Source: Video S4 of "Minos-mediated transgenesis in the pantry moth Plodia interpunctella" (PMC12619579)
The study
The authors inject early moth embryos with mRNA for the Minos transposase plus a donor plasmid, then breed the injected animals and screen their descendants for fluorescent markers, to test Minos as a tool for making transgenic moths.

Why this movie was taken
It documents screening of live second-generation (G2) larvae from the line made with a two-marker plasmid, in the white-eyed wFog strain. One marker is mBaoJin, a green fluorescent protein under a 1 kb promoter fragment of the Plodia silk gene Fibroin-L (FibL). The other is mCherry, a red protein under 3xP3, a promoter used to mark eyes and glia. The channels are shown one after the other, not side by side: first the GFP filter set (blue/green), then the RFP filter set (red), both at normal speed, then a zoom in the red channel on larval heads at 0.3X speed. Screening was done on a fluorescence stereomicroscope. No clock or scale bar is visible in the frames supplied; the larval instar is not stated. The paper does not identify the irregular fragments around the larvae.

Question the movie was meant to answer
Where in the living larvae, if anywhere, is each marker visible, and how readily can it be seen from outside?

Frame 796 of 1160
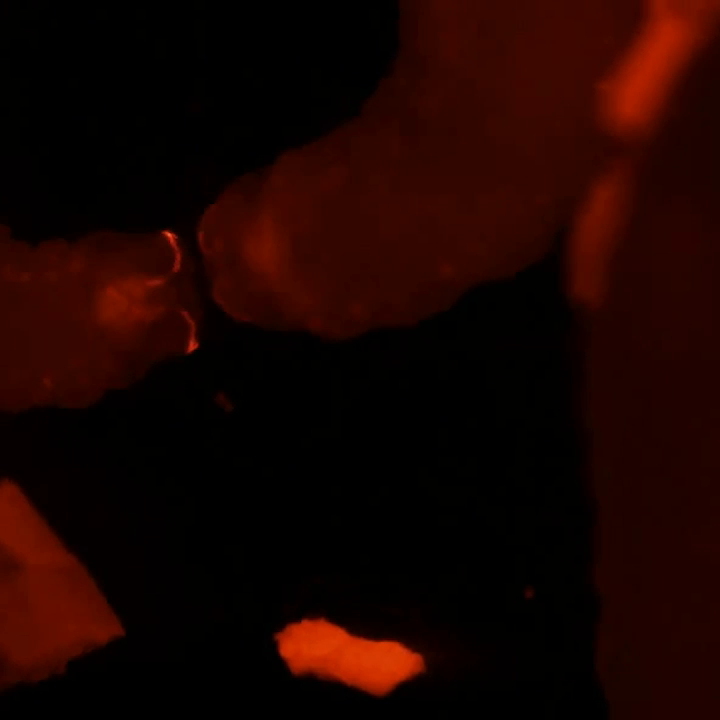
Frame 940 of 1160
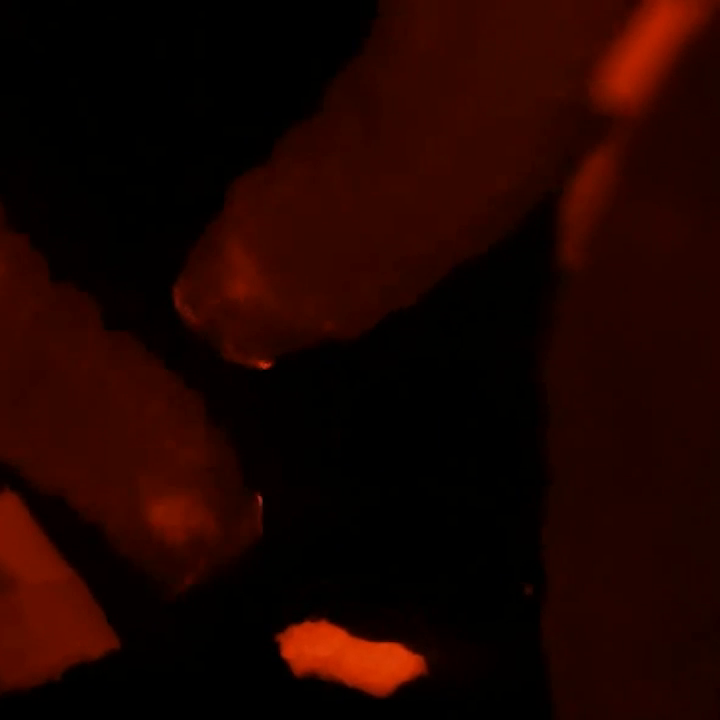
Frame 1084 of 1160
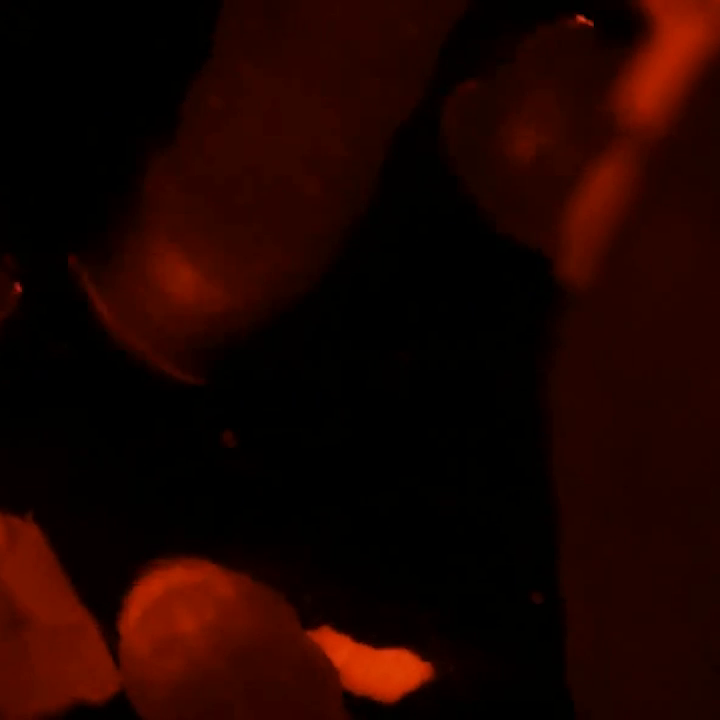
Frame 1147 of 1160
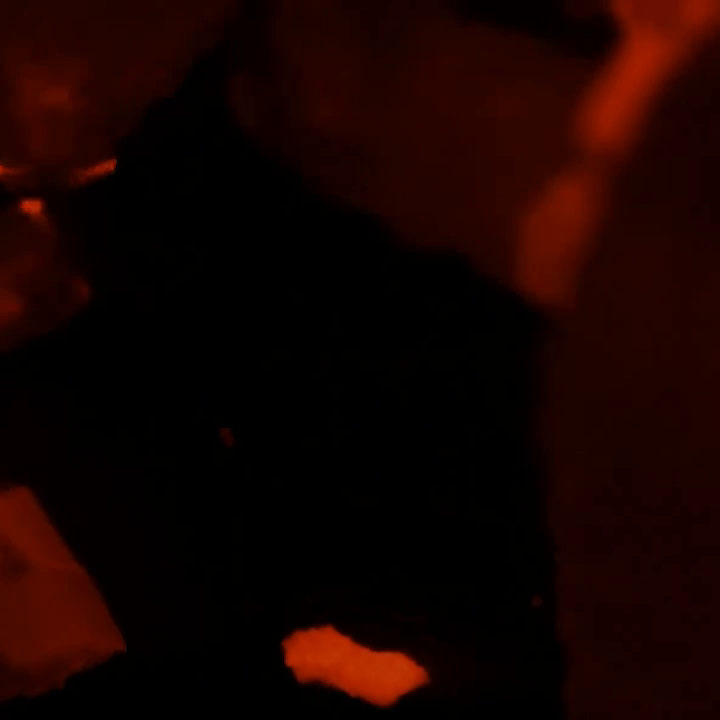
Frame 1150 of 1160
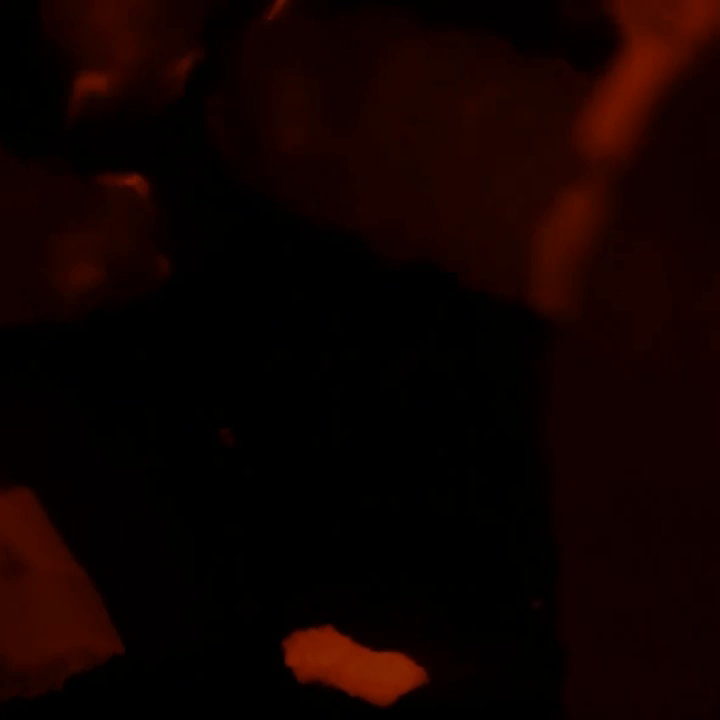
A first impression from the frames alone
Unlabelled third site of red signal: the posterior tip of the larva glows. Seen: as the larva passes, its rounded rear is clearly brighter than the trunk behind the gland bands. It has small bright spots around 1018, is a bright cap at 1051 and shows a crescent at 1084. At low magnification, the rounded end of another larva carries a weak cap beyond a darker zone. Neither the caption nor the background mentions a posterior signal. Established: in Drosophila larvae, 3xP3 reporters also mark hindgut and anal plates. Inference: mCherry may be active in hindgut, rectum, anal plate or the terminal ganglion. Autofluorescent food or frass in the rectum, sclerotized anal cuticle, or a rear lifted toward the lens could look the same, especially as the fragments glow strongly in this channel.

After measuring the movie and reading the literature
Moth larva's eye marker may light its rear
In the one pantry moth larva whose rear is clearly seen in the red movie, the last body segments glow about three times brighter than the dimmest trunk, and unlabelled parts of the authors' figures show a rear glow in four marked hatchlings, so the eye marker may also be active at the rear as in flies, but this was never tested against unmarked siblings.

The 3xP3 promoter is built from Pax6-type binding sites and is used to mark eyes and glia. The reader noticed that the rear of a passing larva also glows in the red view. The glow is there. What makes it is untested: no non-transgenic sibling of this age, starved larva or dissection is available.

The end is a true rear, since the head with its lit ocelli has already passed and the silk-gland bands lie ahead of the glow. Along the body axis the tip reaches 161-167 units against a trunk minimum of 52-54, or about twice the trunk beside the gland. It is not saturated and a static fragment stays steady. It moves with the larva, weakens when blurred and returns when sharp. This is 1 of 1 clearly seen rear. A second larva, at low magnification, has only a narrow cap dimmer than its trunk.

The best support for marker activity comes from the paper's figures. Fig. 2D, the same construct, shows a magenta rear with two brighter patches and no green. One larva in Fig. 1E and two free hatchlings in Fig. S1C, carrying EGFP without the silk promoter, also have a bounded bright rear. That is 4 of 4 pictured hatchlings with two constructs, though the EGFP ones may share a line or an animal. The one uninjected control has no distinct cap in red.

Several results go the other way. The same control is mildly brighter behind under the GFP filter. A larva in Video S2 has a rear rim of 1.4-1.9x under the EYFP filter, as strong as the low-magnification red cap and the 1.5x cap of Video S1, where the rear is still in the eggshell. The green channel of S4 shows no cap, but that rests on one blurred larva sampled three times, so it argues only weakly against glowing food. Galleria, a related moth, was described as neural only.

I put posterior 3xP3 activity at about 50%, with autofluorescence plus tilt and gut contents as serious rivals. Silk-promoter leak is unlikely. Hindgut, anal plate and terminal nervous tissue cannot be told apart here.

In flies such a pattern is ordinary: hindgut and anal plate in Drosophila, anal pads in a Minos-transformed stalk-eyed fly. The source paper displays the rear glow but does not mention it in what I read; passages from the earlier Plodia paper gave no posterior site either. What would be new is only a Plodia example. Imaging starved larvae with and without the transgene, then dissecting the hindgut, would settle it.

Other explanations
Cuticle or tissue autofluorescence plus tilt and focus, about 25%. For: Video S2 rim; control GFP panel mildly bright behind; low-magnification cap narrow; form changes with posture. Against: zoomed cap is broad, 3x, and weakens rather than grows when blurred; 0 of 1 RFP control has a distinct cap. Likely enough to explain the low-magnification larva by itself.
Autofluorescent gut contents or frass, about 20%. For: diet-like fragments are bright in red (about 100) and the larvae may be feeding. Against, weak: fragments also show in green (about 29), where 1 larva with a probable rear, sampled at 3 frames, fades to the tip with no cap, but it is a blurred, tapering end and not the red-capped larva at the same moment. Newly hatched larvae also show rear glow. Red-only frass is not excluded.
FibL-driven leak of mCherry, about 5%. For: the authors infer leak in the gland. Against: in Fig. 2D green is confined to the gland, and the FibL-free EGFP hatchlings also have a bright rear.

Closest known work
Nearest: PMC2999598 (opened by keyword), Minos 3xP3-EGFP in stalk-eyed fly: expression only in larval anal pads, absent from pads of a non-transgenic larva; it says Diptera often show anal pads or papillae. Same promoter, transposon family and body end; differs in order, tissue identified, and no eye/brain signal.
PMC3496687 (opened by keyword): 3xP3-DsRed in Drosophila larval Bolwig organ, CNS, hindgut and anal plate "as previously described". Its Bombyx larval pattern was not checked.
PMC9816379 (opened by keyword): piggyBac 3xP3 in Plodia; ganglia and stemmata, no posterior site in the passages returned; figures not viewed.
PMC12956550 (opened by keyword): Galleria 3xP3-DsRed described as limited to neural tissue; goes against a gut or cuticle domain shared by moths.
PMC11705503 (opened by keyword): mosquito; nothing matching for moths.
Left as new, if real: the posterior domain in Plodia, seen in 2 constructs; not a claim about moths in general.

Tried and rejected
Saturation and gain change as causes: rejected. Separating mCherry from fragments by R:G colour: abandoned, since G rises with R in all regions, like a display mapping. The blurred larva at frames 1117-1151 as a negative rear: rejected, it has lit ocelli and is a head. Video S3 as a test: rear not sharply visible. Low-magnification cap as independent proof: dropped, because a rim of similar contrast occurs in Video S2. The green channel as a strong frass test: downgraded to weak, as it rests on one blurred larva.

